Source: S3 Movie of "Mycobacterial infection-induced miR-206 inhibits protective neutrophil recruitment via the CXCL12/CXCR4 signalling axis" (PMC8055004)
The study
The authors use zebrafish embryos infected with Mycobacterium marinum to ask what the host microRNA miR-206 does in infection. They block it with an antagomiR injected at the single-cell stage and follow bacterial burden, gene expression and neutrophil behaviour.

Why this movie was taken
It is the control half of a sterile-injury test, with no bacteria present. The embryo received a scramble control instead of the miR-206 antagomiR (on-screen label "Scramble control"), and its tail fin was wounded. A companion movie shows a miR-206 knockdown embryo. Neutrophils are green (lyzC:GFP transgene); no other marker is described. Single panel, live time-lapse fluorescence imaging. The printed clock gives hours and minutes post wounding, from 01:00 to 22:15 in the usable frames. Scale bar 100 µm. The wound edge is not marked in the frames, and the embryo's age at wounding is not stated.

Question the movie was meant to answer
How do neutrophils behave over time after a sterile tail fin wound in a control embryo, as a baseline for comparison with miR-206 knockdown?

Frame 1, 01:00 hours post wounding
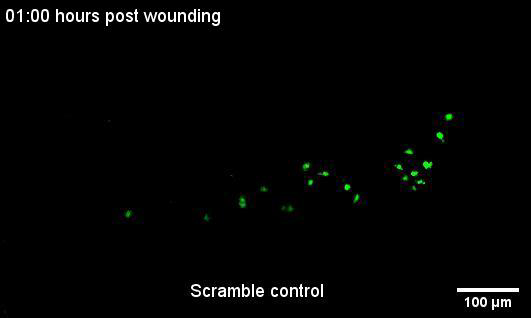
The system is the early innate response to sterile injury in a zebrafish tail. Neutrophils, reported here by lyzC:GFP, are the only cells visible; the epithelium, vessels and macrophages are present but unlabelled. In work on other larvae, cut fin tissue releases damage signals such as hydrogen peroxide and ATP, and chemokines such as Cxcl8 draw neutrophils through the tissue, many of them from the caudal hematopoietic tissue. Cxcl12–Cxcr4 signalling holds neutrophils in that reservoir. Arrivals usually peak within several hours, after which many cells crawl away again or die. With no bacteria and only a scramble oligo, this embryo should show the normal course of recruitment and resolution, against which miR-206 knockdown can be judged.

At one hour, recruitment is probably already under way. Of roughly twenty neutrophils, about half are gathered in a loose group toward one end, with two cells beyond it, while the rest are strung out in a line leading away. I take the group to lie near the wound and the line to follow the ventral tail, but neither is marked. Some cells are rounded and others elongated, as crawling neutrophils can be, though one frame cannot show direction. The fainter, distant cells may lie deeper or express less GFP.

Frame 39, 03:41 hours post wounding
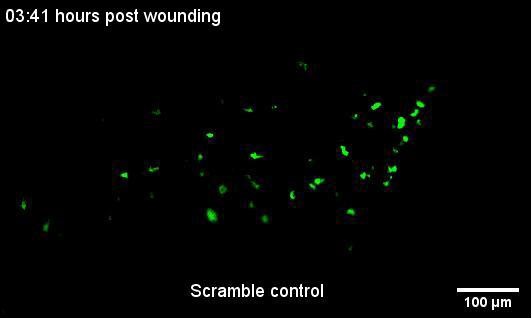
Recruitment has moved into its main phase: the tail now holds roughly twice as many neutrophils, about thirty-seven distinguishable against about nineteen. Numbers change little until about 02:20, then climb by 03:16. Division or newly switched-on lyzC:GFP is unlikely to double them this fast, so most have probably crawled in from the caudal hematopoietic tissue or circulation, although cells coming into focus could add some.

The far end filled before this rise. Nine or ten neutrophils already lay there at 01:00; their loose group rearranges into a slanted file by 01:12, and the file recurs in much the same place, reaching only about fourteen cells by 03:41. It probably follows the wound margin, so early arrivals may have come before filming began. Most of the extra cells are instead scattered across the tail behind it, so the early line no longer defines a route. Stretched and forked cells suggest active crawling, driven by actin-rich protrusions at the front and myosin contraction behind. Individual paths cannot be followed, so arrivals and departures may be mixed; net accumulation still dominates, with no clear resolution yet.

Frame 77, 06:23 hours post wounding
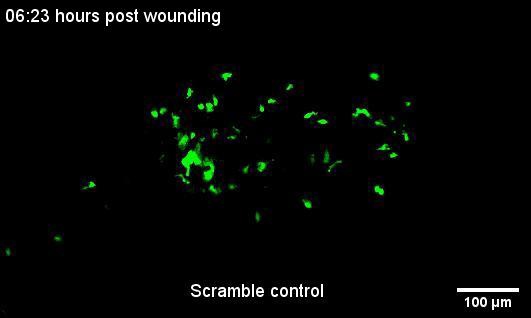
Neutrophils keep arriving in the tail but gather away from the presumed wound. At 04:07 only a few stretched cells occupy a site in mid-tail, roughly 300 µm from the far row. By 04:36 they form a compact knot, which enlarges through 05:27, loosens into more distinct cells by 05:57, and at 06:23 includes two bright masses ringed by single cells. This resembles swarming. In other zebrafish wounds, neutrophils touching dead tissue release ATP through connexin-43 channels, and the resulting calcium alarm spreads through the cluster and drives LTB4 production (PMC7372224); a pioneer that rounds up and sheds chromatin can seed the swarm (PMC8298094). That relay is a guess here, as no pioneer death is identifiable; local tissue damage or shared retention cues could also gather cells.

The far row thins from about fifteen cells at 03:58–04:24 to about eight by 06:10. Some neutrophils have probably left it, but their paths cannot be traced to the knot. Over the same interval the total rises from about thirty-seven to at least fifty, with merged cells hiding more. The wound margin therefore seems to pass an early peak near four hours while recruitment into the tail continues: redistribution on top of arrival, not resolution.

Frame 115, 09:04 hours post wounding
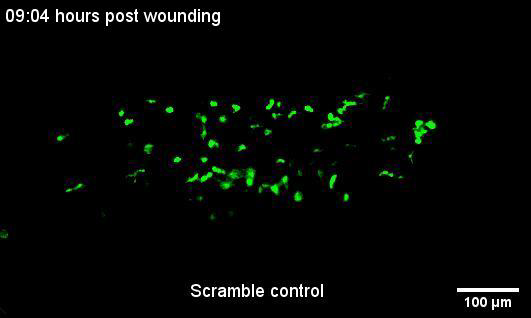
The neutrophil knot dissolves while the total population stays high, so the attraction is local and temporary rather than the whole response ending. It does not go in one step: the bright mass shrinks by 07:43, packs together again around a dark centre at 08:13 and once more at 08:26, then breaks into separate cells by 08:39 and is no longer a distinct knot at 09:04. From its first compact form at 04:36 it lasts about four hours, longer than the roughly two-hour persistent swarms described at other larval fin wounds (PMC8298094). Because many separate cells appear nearby as it loosens, dispersal explains its loss better than mass death, though some death can't be excluded. In zebrafish wounds, Cxcr1 is internalised in clustered neutrophils while Cxcr2 stays at the surface and promotes dispersal (PMC6856356); that switch could act here, but neither receptor is visible.

Neutrophils now occupy two loose bands, probably along the dorsal and ventral sides of the tail. At the far end, thinned at 06:23, cells gather again from about 07:18 and form a small tight group by 09:04, so that thinning was not lasting departure. Roughly sixty cells can be distinguished against about fifty at 06:23, partly because merged cells have separated, so recruitment probably continues slowly. There is still no net resolution.

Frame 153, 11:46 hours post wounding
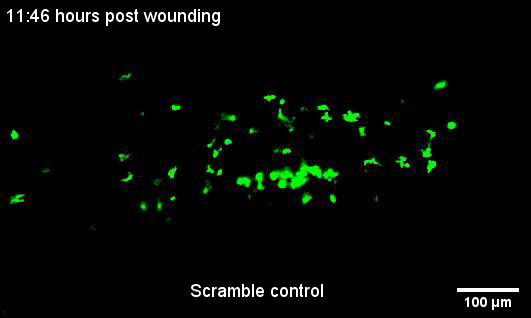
Neutrophils cluster again, but at a new place. By 09:30 a few cells group in the probable ventral band. At 09:59 there are two groups, one a short column, and by 10:25 one main mass dominates, about 250 µm from the far end. It is largest and least resolvable at 10:50–11:20, then loosens by 11:46 into a chain of rounded cells. The site lies about 100 µm nearer the far end and 50 µm further ventral than the dissolved mid-tail knot, where a loose column of cells still stands, so this is not the old swarm re-forming. Separate cells thin out nearby as the mass grows, which favours local gathering, though individual joins cannot be followed. LTB4 and chemokine relay could drive it, but that is inference. If this band includes the caudal hematopoietic tissue, Cxcl12-Cxcr4 retention could contribute.

The tight far-end group breaks into a loose line by 09:59, and a few cells remain there throughout; the outermost, a round cell, holds its place in the tissue the whole time and may be arrested or dying. From 10:50, more cells appear at the opposite end. They could be leaving the wound or newly arriving. About seventy cells are distinguishable even with many hidden in the mass, so the population is still growing and there is no net resolution.

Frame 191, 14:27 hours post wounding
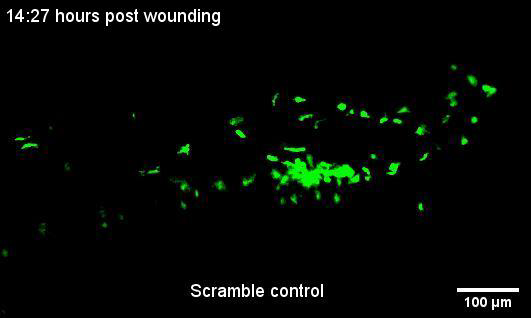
Neutrophils now hold a lasting aggregate instead of dispersing, so the loosening at 11:46 was a pause. The chain condenses by 12:11, splits into several clumps at 12:41, and merges into a streak roughly 200 µm long by 13:32. It partly opens at 14:02, then tightens at 14:27 into a mass fringed by single cells. This remodelling suggests continual exchange with the surroundings, but joins and exits cannot be followed. The aggregate keeps the same distance from the far end, about 240–265 µm, as the whole tail drifts outward, so it is tied to the tissue. It is not where the 04:36 knot formed, which was farther from the far end and in mid-tail. At about five hours it has also outlasted ordinary larval swarms. A ventral niche, possibly caudal hematopoietic tissue with Cxcl12-Cxcr4 retention, therefore gains weight, though a persistent local damage source remains possible.

Elongated cells in the probable dorsal band suggest active crawling. At the far end, about ten cells form a curved line, so the presumed wound margin stays occupied. One or two sit well beyond it on the dorsal side; the rest of the outward shift is largely the drift of the tail itself. Fainter cells trail toward the opposite end; their direction is unclear. Net resolution is still not evident.

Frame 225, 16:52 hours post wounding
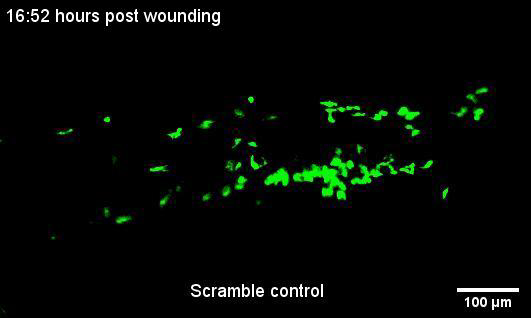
Neutrophils keep the aggregate in place but pack it more loosely, so a long-lived gathering site now seems a better reading than a series of separate swarms. The mass stretches and begins to split by 15:14, and opens into clumps and many single cells, especially toward the far end, at 15:39. It regathers at 16:05 and is a knobbly chain with visible rounded cells by 16:52. Cells probably adhere, let go and exchange places within it; the population does not simply scatter or vanish. Lasting Cxcl12-Cxcr4 retention or persistent damage signals could explain this, and LTB4 relay could add to either. Rounding could mean slow, retained cells or early death; GFP cannot separate them.

In the probable dorsal band, neutrophils draw into a closer row from about 15:39, many still elongated, so gathering is not confined to one site. The far end falls from about ten cells to five or six, but it has thinned and refilled before, so this is not yet resolution. Separate cells still line the opposite end, their direction unresolved.

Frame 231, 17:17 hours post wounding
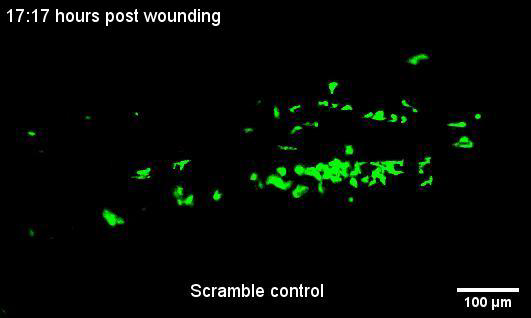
Neutrophils keep the aggregate in its long-lived place while reshaping it within minutes. Individual cells are distinguishable at 17:00, pack into a nearly continuous mass by 17:04–17:09, and separate into clumps again by 17:13. At 17:17 they form a connected chain, with branched, irregular cells on the side toward the far end. Such quick, reversible packing needs living, motile cells, so early death becomes a poor explanation for most of the rounding noted at 16:52. Retention with local crawling and changing contacts fits better, whether Cxcl12-Cxcr4 or persistent damage signals hold the cells there.

The probable dorsal row loosens, so its earlier tightening was temporary. Just outside it, one or two elongated neutrophils appear to shift away from the far end from 17:00, perhaps reverse migration, though their identity between time points is uncertain. The far end briefly forms a curved file, then retains only a few cells. The opposite end looks sparser at 17:17, but counts there fluctuate, so net resolution remains unproven.

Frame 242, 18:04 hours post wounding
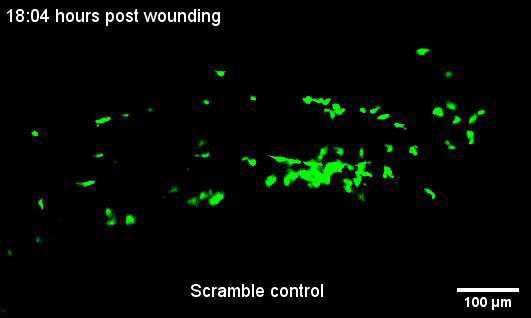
Neutrophils now show clear two-way traffic, while the aggregate stays put. Just outside the probable dorsal band, two elongated cells side by side at 17:21 part in opposite directions. One reaches the far end by 17:43. The other advances steadily away from it until 17:55, covering roughly 400 µm in 40 minutes, or about 10 µm/min. It then turns around and has come back about 75 µm by 18:04. The long run looked like reverse migration, if the far end is the wound, but the turn shows that the cell was not committed to leaving.

The far end meanwhile refills from about three cells to nine, mostly between 17:43 and 17:55. Stretched neutrophils line the route from the aggregate until 17:47, then this file thins as the far end fills; others stand at the nearby tip of the dorsal row. Both bands probably supplied the arrivals, so retention in the aggregate is leaky and wound attraction probably persists. Its core tightens by 17:55, then opens slightly.

The opposite end repopulates too, making its sparseness at 17:17 temporary. Departure by individual cells is not yet net resolution.

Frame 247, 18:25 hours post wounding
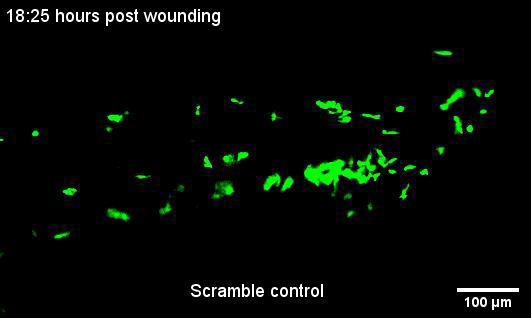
Neutrophils patrol back and forth instead of committing to one direction. Just outside the probable dorsal band, a lone elongated cell near the far end crawls away from it until 18:12, then turns and passes its starting point by 18:25, at roughly 8–9 µm/min each way. Repolarisation, in which Rac-driven protrusion switches ends or the cell makes a U-turn, could explain this. The cell that turned at 17:55 keeps travelling toward the far end, at about 7 µm/min, and drops into the dorsal band by 18:21. Two reversals on one route within twenty minutes suggest searching more than a directed exit. In other larvae, dispersal from tail wounds is better described as random spreading than as repulsion (PMC3413999), and Cxcr2 signalling promotes such two-way motion (PMC6856356).

The aggregate tightens around 18:17 while neutrophils string out from its far-end side. By 18:21 they make a curved file toward the presumed wound, which thins by 18:25. Some probably move outward, but individual arrivals cannot be confirmed. About eight far-end cells remain, sometimes pressed together, and the dorsal row bunches too. Retention and wound-directed crawling still coexist, without net resolution.

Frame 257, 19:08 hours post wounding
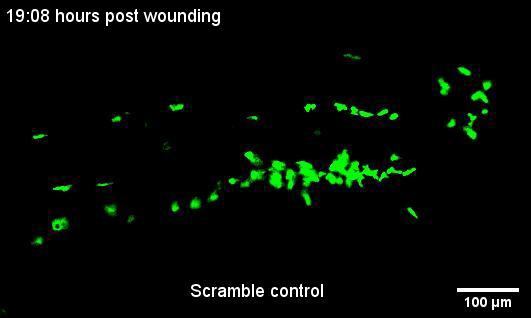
Neutrophils keep their gathering site but spread it along the tail, away from the presumed wound. The aggregate stays compact until about 18:38, lengthens by 18:46, and gains a second clump on its opposite-end side at 18:55–18:59. By 19:08 both have opened into a chain roughly 300 µm long, with many cells distinguishable. Loose neutrophils stood on that side beforehand, so the clump probably combines local arrivals with cells from the core. Spreading along one axis suits retention along a vessel or the caudal hematopoietic tissue better than a single point source, though neither is labelled.

The outer cell that turned back at 18:12 appears to reach the far end by 18:38. Another neutrophil leaves it from about 18:46, covering nearly 200 µm by 19:08 at roughly 8–9 µm/min, so this route carries traffic both ways. The file linking aggregate and far end has broken up by 18:46, yet about ten cells remain there. Neutrophils redistribute without net resolution.

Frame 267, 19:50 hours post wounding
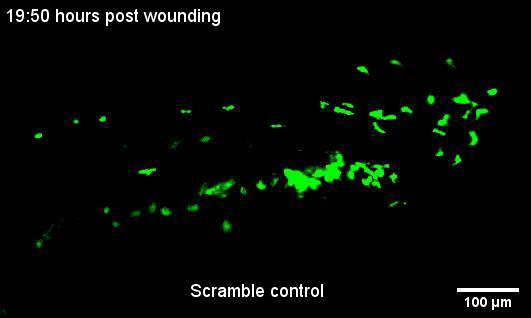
Neutrophils reinforce the presumed wound this late in the response while the aggregate draws in again. A curved file links the aggregate to the far end at 19:16, and by 19:20 stretched cells also bridge from the dorsal row. Both links thin as the far end fills from about ten cells to twelve or more by 19:37–19:50. The two bands probably supplied these cells, implying that attraction persists at nearly 20 hours, although exact joins are not traceable.

The spread I noted at 19:08 was temporary: the aggregate shortens to roughly 200 µm by 19:29, then loosens mainly toward the far end, with distinct cells there at 19:50. Fainter neutrophils left on its opposite side gather into a small, loose group, so some may have detached. Cell shuffling within a retaining niche still fits.

The outer cell leaving the far end turns back at 19:12, roughly 250 µm out, and returns at about 7–8 µm/min to the edge of the far-end group by 19:37. It is the third cell to reverse on this route, again favouring patrol over committed reverse migration. Resolution is still not evident.

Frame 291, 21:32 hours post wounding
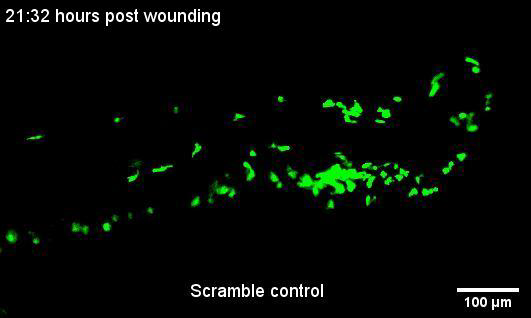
Neutrophils keep the wound and the aggregate connected at over 21 hours, so the control response is still turning over rather than resolved. The far end drops from about twelve cells to eight or nine by 20:16–20:24, so the reinforcement I noted at 19:50 was short-lived. Stretched cells bridge from the dorsal row at 20:58, yet occupancy stays around six to ten until about 21:24 and only returns to about twelve by 21:32. That bridge thins by 21:32 as the dorsal row bunches again. The swings are no larger than chance would give for so few cells, so they need not mean a changing wound signal.

The aggregate stays compact until 20:41, then sheds a file of small, irregular cells toward the far end. By 21:32 its core is shorter, and neutrophils trace a curve from it around the far end, strengthening the view that a wound or fin margin lies there. The cells' shapes suggest crawling out of a leaky retention niche, though the smallest could include dying cells. The loose group beside the aggregate had scattered by 20:07, and faint rounded cells still line the ventral side toward the opposite end.

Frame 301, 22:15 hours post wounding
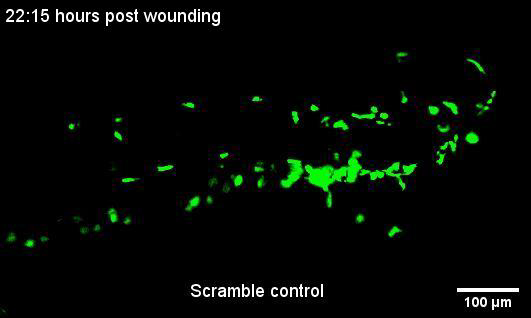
Neutrophils end the movie still trafficking between the aggregate and the presumed wound, so this control shows prolonged turnover without net resolution by 22:15. The aggregate rounds up into a dense core by 21:53, then opens by 22:06 into a chain about 200 µm long, with irregular cells at its far-end tip. Many small cells beside it have joined larger clumps or stretched out by 21:45, so widespread death is an unlikely reading of their shapes at 21:32; retention with exchange still fits. The round cell that has sat at the far end since about 08:15 is the exception: it has not moved with respect to the tissue and now shows about a quarter of the area it had near 10:00, so it is probably dying or being cleared.

From 21:41, forked and elongated neutrophils crawl outward on the ventral side, probably into the fin fold. They pass beyond the curve I took for a wound or fin margin, so its ventral arm was a transient path instead. The dorsal row loosens and strings out toward the far end by 22:06, probably helping to supply it: about seven cells at 21:41, thirteen at 21:49 and again at 22:15. Close to ninety cells are now distinguishable against about nineteen at 01:00, though one embryo with an unmarked wound is a limited baseline for miR-206 knockdown.

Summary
After sterile injury, damaged fin tissue is known to release hydrogen peroxide, ATP and chemokines that draw in neutrophils, while Cxcl12-Cxcr4 signalling retains others in the caudal hematopoietic tissue. None of these signals is labelled here. Distinguishable neutrophils (lyzC:GFP) rose from about nineteen at 01:00 to thirty-seven by 03:41, fifty by 06:23, sixty by 09:04 and nearly ninety by 22:15. Early gains were probably recruitment; later ones could include new neutrophils formed during development. The far end, probably the wound, did not follow this rise: it held nine or ten cells at 01:00, about fifteen near 04:00, eight by 06:10, and then mostly six to fourteen. A swarm-like knot formed in mid-tail by 04:36 and had broken up by 09:04. From 09:30 a second, lasting aggregate formed at a different site, probably ventral and about 225–265 µm from the far end, and came to hold some 45% of the fluorescent area. Cells bridging from it and from the dorsal row probably supplied the far end. Retention and wound attraction thus appear to coexist, with continual exchange.

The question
The movie answers partly. In this control embryo, the presumed wound peaks near four hours and then stays thinly occupied, while the tail as a whole keeps gaining neutrophils, mostly in a ventral aggregate and dorsal row. Individual cells crawl both toward and away from the far end, at about 7–10 µm/min, and I see no net resolution by 22:15. Exact wound recruitment cannot be scored, because the wound edge is unmarked, merged cells defeat counting and the aggregate may be normal hematopoietic tissue. The companion knockdown embryo also fills dorsal and ventral bands and gains neutrophils until late, so those features are not special to the control. It keeps more of its signal near the far end at about 06:25 (roughly 40% against 17%). With one embryo each and no unwounded control, that difference is only suggestive.

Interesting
1. Neutrophils keep an aggregate at one tissue site for nearly thirteen hours while repeatedly packing and loosening (09:30–22:15), much longer than the roughly two-hour persistent swarms reported at larval fin wounds (PMC8298094). It could be a Cxcl12-Cxcr4 niche or persistent swarming. I favour a niche, with moderate confidence. A vessel reporter, unwounded siblings, and Cxcr4 or LTB4-receptor blockade would separate these.

2. Three lone neutrophils outside the dorsal band move away from the far end and then reverse: one after a 400 µm run at 17:55, one at 18:12 and one at 19:12. Apparent reverse migration may often be patrol, which agrees with random rather than directed dispersal in other larvae (PMC3413999). Confidence is good for the turns, which occur in nearly empty tissue, but low for how common they are. Photoconverting wound neutrophils and tracking them for hours would test it.

3. Far-end occupancy falls and refills late in the response, yet the swings are no larger than chance predicts for about ten cells and show no rhythm, so I do not infer pulsing wound signals. One round cell there stays fixed in the tissue from about 08:15 and shrinks to about a quarter of its area, probably dying or being engulfed. A death marker with labelled macrophages would show which, and several embryos would test whether refilling is more than chance.

